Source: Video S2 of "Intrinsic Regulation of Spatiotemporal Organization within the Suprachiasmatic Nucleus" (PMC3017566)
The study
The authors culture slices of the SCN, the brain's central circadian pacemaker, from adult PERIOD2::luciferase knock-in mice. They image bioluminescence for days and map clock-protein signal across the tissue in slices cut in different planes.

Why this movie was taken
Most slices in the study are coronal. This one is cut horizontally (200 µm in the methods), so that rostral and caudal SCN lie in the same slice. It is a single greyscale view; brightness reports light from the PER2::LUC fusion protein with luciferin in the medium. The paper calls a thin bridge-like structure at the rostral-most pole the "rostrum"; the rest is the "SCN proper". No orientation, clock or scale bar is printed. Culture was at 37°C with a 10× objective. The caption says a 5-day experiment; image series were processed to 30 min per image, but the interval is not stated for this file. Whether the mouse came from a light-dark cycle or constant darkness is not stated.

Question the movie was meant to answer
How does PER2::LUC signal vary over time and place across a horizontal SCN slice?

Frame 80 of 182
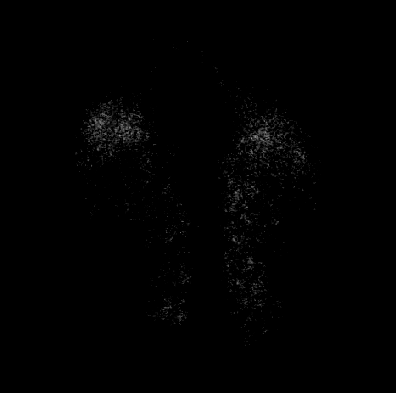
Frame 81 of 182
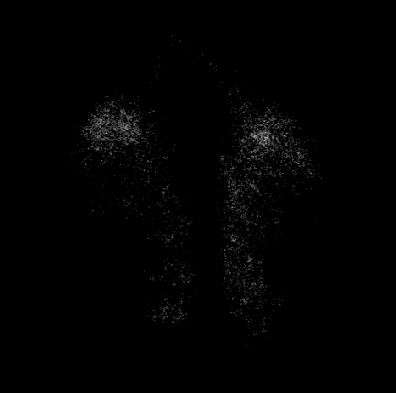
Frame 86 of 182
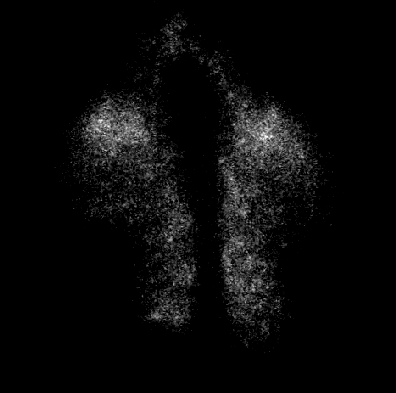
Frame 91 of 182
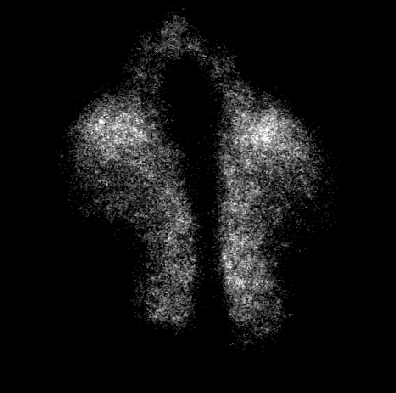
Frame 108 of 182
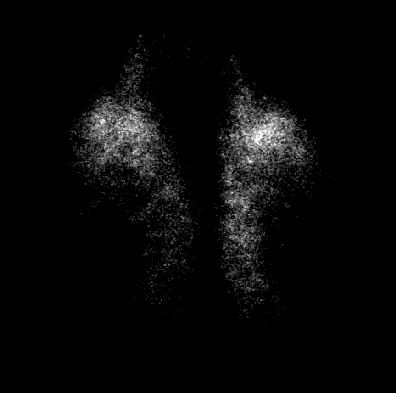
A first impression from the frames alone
Patch trough level jumps between the second and third troughs while caudal strips still go dark. Frames: the patches are nearly dark at frame 73 but clearly lit at frames 119 and 171-182, whereas the caudal strips are dark at all three troughs. Summary measurements give patch troughs of about 3-4% of the preceding crest at frame 73, then about 40-60%. The change is not monotonic, since the frame 73 trough is deeper than the frame 26 trough. This fits poorly with steady luciferin loss or a uniform offset. Inference: patch cells lose synchrony, cycle less deeply, or clear PER2 more slowly. Both nuclei change in the same cycle, so a shared cause is likely.

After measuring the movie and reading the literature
Part of the rostral clock stays lit
In both slices seen that contain the main rostral part of the mouse brain clock (4 of 4 nuclei), this tissue stopped going dark at its third daily low point in culture and gave more light overall while still cycling, whereas the rear tissue stayed dark or nearly dark at its low points; the cause is untested.

What cannot be decided comes first. These movies do not resolve cells in depth, have a background subtracted, and contain no protein-decay or tissue-health measurement. The cause is therefore inferred.

What is seen is a regional change. PER2 reporter light rises and falls daily. For two cycles the two rostral patches darken almost fully, to 10 and 6 grey levels near frame 73. At the next trough, near frame 118, they hold 76 and 89, and later 108 and 127, against crests of 165-217. The caudal strip ends reach 0-1 at every trough. The first reader's observation is right, with two limits: the right mid strip rises a little, and the rostral-most bridge goes fully dark each time. So the effect belongs to the patches, not to all rostral tissue.

Pixels below the floor are clipped to black, and percentages depend on that floor. Estimates below it suggest that the unusually deep frame-73 trough was shared, but that the later rise was not: about +91 in patches, +42 in the right strip, +9 in the left. A uniform offset does not explain the jump.

Video S1 gives the best support. Its rostral slice, cultured apart from the central and caudal ones, goes from about 5% to 50% of crest at the same trough, in both nuclei. Central nuclei do not; caudal ones rise only to 4-8%. That makes 4 of 4 rostral nuclei, but only two slices.

Loss of synchrony would flatten the rhythm without adding light. Yet mean patch light rises about 60% and S1 rostral light by 36-40%, while caudal light falls. Neighbouring pixels mostly stay within an hour in phase and each pixel's own trough is raised. Phase spreading alone is thus unlikely, though cells mixed in depth may hide some. Slower clearance fits the halved fall after crest 3 and the late fourth trough, but not the punctual third trough.

I favour sustained PER2::LUC added to a shallower rhythm. Against it: S1 crests hardly grow, near the display ceiling, and one rostral part falls; the late loss of common phase among patch spots does not repeat as a switch in S1. The single spot that stayed lit was hand-picked and lies outside the patches.

The source paper's text and opened figures use first cycles and detrended traces and do not report this; Figs 2 and 3 were not opened. The nearest outside paper, in rat, finds rostro-lateral period differences but subtracts the daily mean. What remains new is the rise in rostral trough and mean. Physiology and culture stress cannot be told apart here.

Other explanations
1. Phase spreading only ('lose synchrony'). For: late patch-spot incoherence and wider peak times; the paper finds the widest phase range in rostral slices. Against: mean light rises, pixel phase SD mostly <1 h; a rough cosine estimate needs about 5 h. Blur through 125-200 µm could hide mixed cells. Sole cause 15%; contributor ~60%.
2. Slower PER2 clearance. For: fall after crest 3 is halved (12.2 and 12.6 to 6.0 and 6.7). Against: caudal fall also slows (13.7 to 7.8), trough 3 is not late (118 vs 118-120). Trough 4 is late (174-179 vs ~170-172), which favours it. Not measured directly. Sole cause 12%.
3. Uniform offset or background drift. Against: far background stays at zero, though it is clipped, so this is weak; unequal block rises; caudal ends dark. It may explain trough 2 being deeper than trough 1. Cause of the jump 5%.
4. Display scaling, saturation, splicing. Against: opposite trends in the same frames, mid-range troughs, no repeats. 2%.
5. Focus, thinning or movement. For: apparent shift, lateral tissue dims. Against: total rostral light rises; crest 3 falls while trough 3 rises. Not excluded as a contribution. 8%.
6. Culture stress, damage or gliosis raising non-rhythmic reporter light. Not testable here; a possible cause of the best explanation, not an alternative.
7. Handling event near frame 100. None found in the Methods passages read; companion tissue continues.

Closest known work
PMC9578605 (opened, passages; nearest outside paper): rat Per2::dLuc horizontal slices, rostro-lateral long-period and caudal short-period regions, some desynchrony even in vehicle slices. Same region and plane. Differs: rat, promoter reporter, 24 h moving average subtracted, so a raised trough would not show. Left as new: the rise in rostral trough and mean level.
PMC3017566 (opened; source): same tissue; rostral late phase and wide phase spread in cycle 1, no trough or mean rise.
PMC4596014 (opened, passages): cells of aged PER2::LUC mice kept in DD rapidly desynchronise; a search for 'rostral', 'damp', 'trough' and 'baseline' found nothing.
PMC11918361 (opened, passages): simulated coronal cuts disturb SCN dynamics most, horizontal least; no late regional level.
PMC4159586, PMC5179103, PMC5562299, PMC2776301: seen in search results only, not opened.

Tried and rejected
Uniform offset tested with clipped-Gaussian block estimates: rejected for the jump, accepted as possible for the trough 1 to 2 change. Phase spreading as sole cause tested with per-pixel timing, Fourier synchrony and cycle means. Antiphase spots chosen at frame 118 discounted as selection-biased and replaced by spots chosen on 48-frame means; that test did not repeat as a switch in S1. The central slice of S1 even became more coherent over time (0.28, 0.36, 0.67). Scripts that failed on array shape were rerun. Not possible: single-cell tracking, raw floor, decay after translation block.

